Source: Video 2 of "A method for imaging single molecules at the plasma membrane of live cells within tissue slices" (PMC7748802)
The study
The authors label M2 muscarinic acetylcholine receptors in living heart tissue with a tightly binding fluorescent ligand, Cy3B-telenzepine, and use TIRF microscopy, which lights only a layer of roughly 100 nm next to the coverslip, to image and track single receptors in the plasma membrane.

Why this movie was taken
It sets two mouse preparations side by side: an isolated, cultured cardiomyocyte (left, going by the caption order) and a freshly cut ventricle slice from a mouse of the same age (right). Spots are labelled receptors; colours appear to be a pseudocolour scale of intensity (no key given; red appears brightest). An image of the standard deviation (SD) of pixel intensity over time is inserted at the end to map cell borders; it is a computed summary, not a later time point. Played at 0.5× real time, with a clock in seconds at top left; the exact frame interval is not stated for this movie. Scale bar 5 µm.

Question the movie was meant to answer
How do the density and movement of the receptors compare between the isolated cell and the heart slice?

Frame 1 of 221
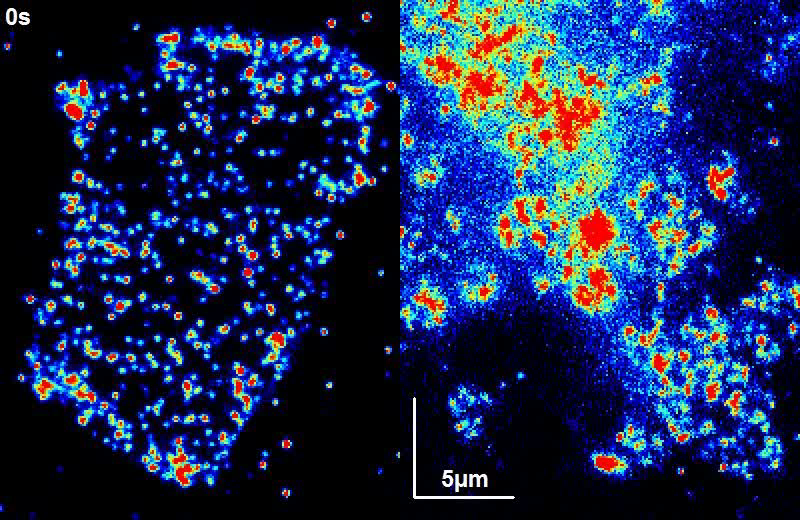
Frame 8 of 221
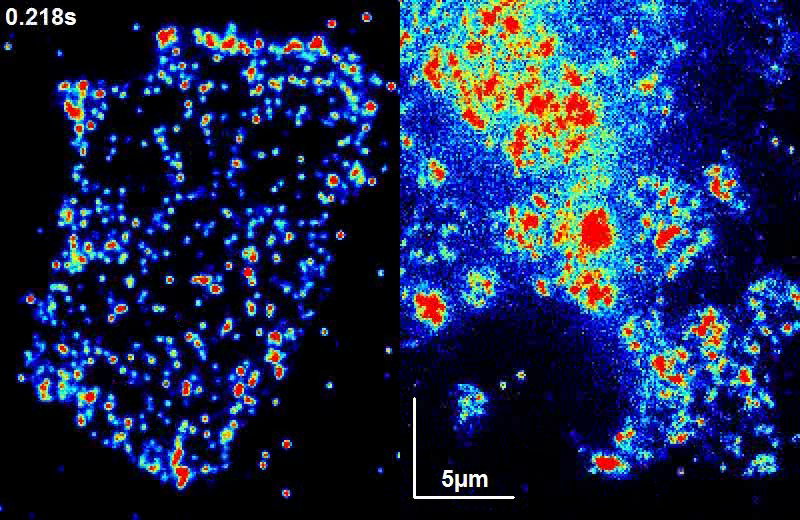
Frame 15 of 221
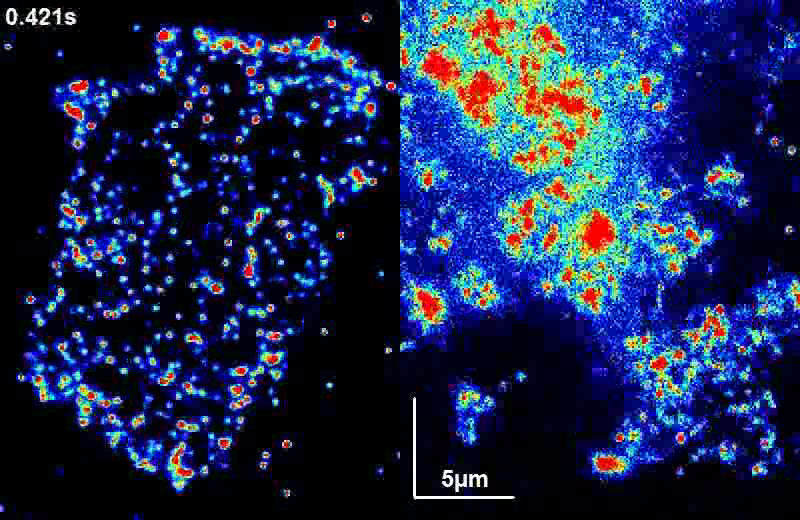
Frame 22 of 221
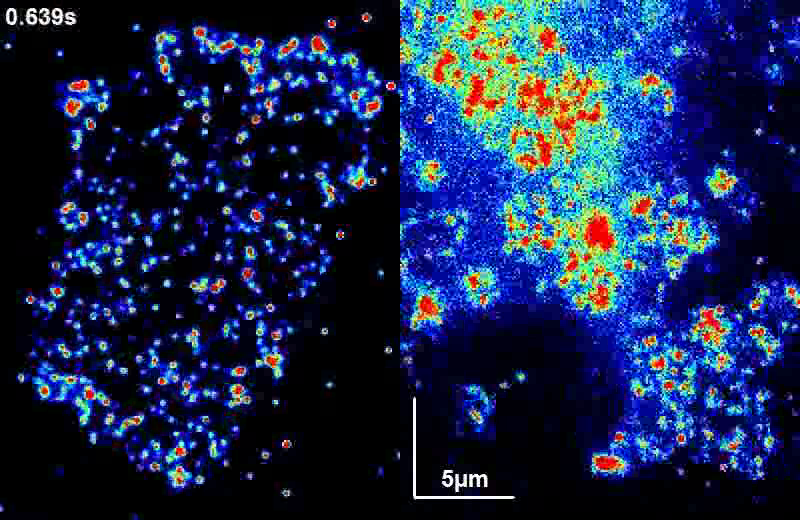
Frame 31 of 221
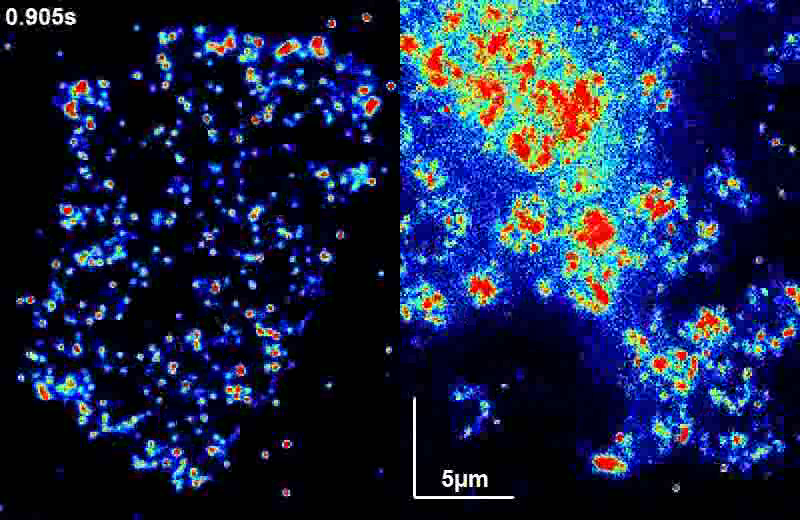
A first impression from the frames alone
Faster receptors in the slice may reflect bleb-like membrane lacking a cortex, not native tissue. Frames: spots reshuffle sooner in slice discs than in the isolated cell, and the fast-moving areas are the rounded discs of the SD map. Established knowledge: membrane proteins often diffuse faster in blebs whose membrane has detached from the cortical cytoskeleton. Inference: if cutting produced the discs, the contrast could come from a lost cortex or from a different cell type, rather than from culture slowing the isolated cell. This is a direct rival to the intended reading of the movie.

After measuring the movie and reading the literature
Fast slice receptors: membrane blebs not ruled out
Receptors in the round patches of one heart slice move about four times faster than in one cultured heart cell, as the authors already report, but whether the patches are blebs lacking an internal skeleton was never tested and the available evidence is mixed.

Tests that would decide the bleb reading (actin in the discs, a myocyte marker, tracking in deliberately blebbed cultured cells) do not exist in this paper and cannot be run on its movies. The cause therefore stays open; only the speed difference is seen.

That difference is real in this movie. With the paper's track limits, the one isolated cell gives a median D of 0.076 µm2/s and the discs of the one slice field 0.281, about 3.7-fold. Twenty of 20 discs with enough tracks lie above the isolated median and 19 of 20 are more than twice it. Image correlation agrees in direction. My tracker underestimates fast motion in crowds, so the true disc value is probably 0.4-0.6. Twelve of 12 zebrafish regions are also fast, and both surfaces of a cultured HL-1 cell are slow. All this is already in the paper, 0.62 against 0.16 in Table 1 and Fig 3F-G, and in its 2013 forerunner.

The authors infer that culture alters the membrane and treat the discs as footprints of cells with native shape. They admit damage at the cut face but do not discuss blebs or cortex. For the bleb-like rival: three clustered disc pairs are only 2.2-2.5 µm apart, so by inference those are lobes, not separate myocytes; the fold change matches receptors in cortex-free vesicles; freshly dissociated myocytes and two cell lines are all slow; and glass contact is not the brake in HL-1 cells.

Against it: thin tubes in slices, corrected for one-dimensional motion, give D near 0.8, the same as the bodies, so speed is not special to discs. Some fast zebrafish regions are teardrop-shaped. Disc 23 is hardly faster than the isolated cell. Mobile signal persisted in discs (median 0.82, range 0.29-1.88) but fell to 0.13 in the isolated interior and 0.38 at its rim, which does not favour small sealed vesicles, though laser power may differ. In Video 5, none of 3 candidate events was a clear disc-to-tube passage, and one was ambiguous.

I put weakened cortical constraint at about 40%, level with slowing by culture at 40%, and another cell type at 12%. Faster diffusion in blebs is long known, so this is a fair, untested caveat rather than a discovery.

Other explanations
1. Culture alters membrane properties and slows isolated cells, the authors' reading (about 40%, effectively tied). For: tubes are as fast as bodies; zebrafish 12 of 12 regions fast; slices still beat. Against: freshly dissociated myocytes, CHO and HL-1 share the slow value; HL-1 membrane off the glass is equally slow. Untested.

2. Different cell type or neuronal swellings in the slice (about 12%). For: only about 5-10% of dissociated heart cells carry label, and some cells counted may be non-myocytes; discs lie beside nerve-like tubes. Against: no clear tube-to-disc passage, 0 of 3 candidates with one ambiguous. No marker either way.

3. Artefact from crowding, linking, frame rate or display (about 5%). Against: same clock for both panels; the tracker underestimates fast motion; a second method agrees in direction. For: absolute values are biased and the colour inversion is approximate.

4. Vibration of the slice or membrane tilt (about 3%). Against: static spots outside the discs read 0.022; tilt would lower apparent speed.

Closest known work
Nearest: PMC3605596 (Nenasheva 2013, opened): same receptor and ligand, slice 0.6 against 0.11-0.17 in cultured and dissociated cells, circular "foot-prints", explained by reduced lipid mobility in culture. No bleb or actin discussion in the passages read; its supplement was not read.
PMC5579168 (opened by passages): single-pass receptors 4-5 times slower in intact membrane than in cortex-free vesicles; same kind and size of effect, different receptor, chemically induced. It cites Tank, Wu and Webb 1982 on enhanced diffusibility in muscle membrane blebs, known to me here only by title and not openable.
PMC4265843 (opened by passages): a phospholipid rises from 0.32 to 6.4 µm2/s in actin-depleted blebs.
PMC7754681 (commentary): not available.
What is left as new: only the untested application of the bleb effect to these M2 slice values.

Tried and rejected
Image correlation for absolute disc D: rejected, overshoots in simulation. Absolute D from my tracker: not used, as it reads 0.25-0.28 for a known 0.6 in Video 6. Disc diameter as a bleb test: rejected, since by TIRF geometry (established knowledge) a 10 µm rounded cell seen to about 150 nm also gives a footprint of about 2.4 µm; spacing is better but was not modelled. Bleaching as a sealed-vesicle test: only suggestive, as disc values scatter 0.29-1.88 and panel laser powers are unknown. Tube-to-disc crossing in Video 5: 76 raw hits were mostly overlays piling up on the right disc, where a tube overlies the edge; a stricter search at the left neck gave 3 episodes, none a clear crossing, frame 697 ambiguous because a disc track meets the tube track at the neck. Only every second frame was kept, so rare crossings could be missed.

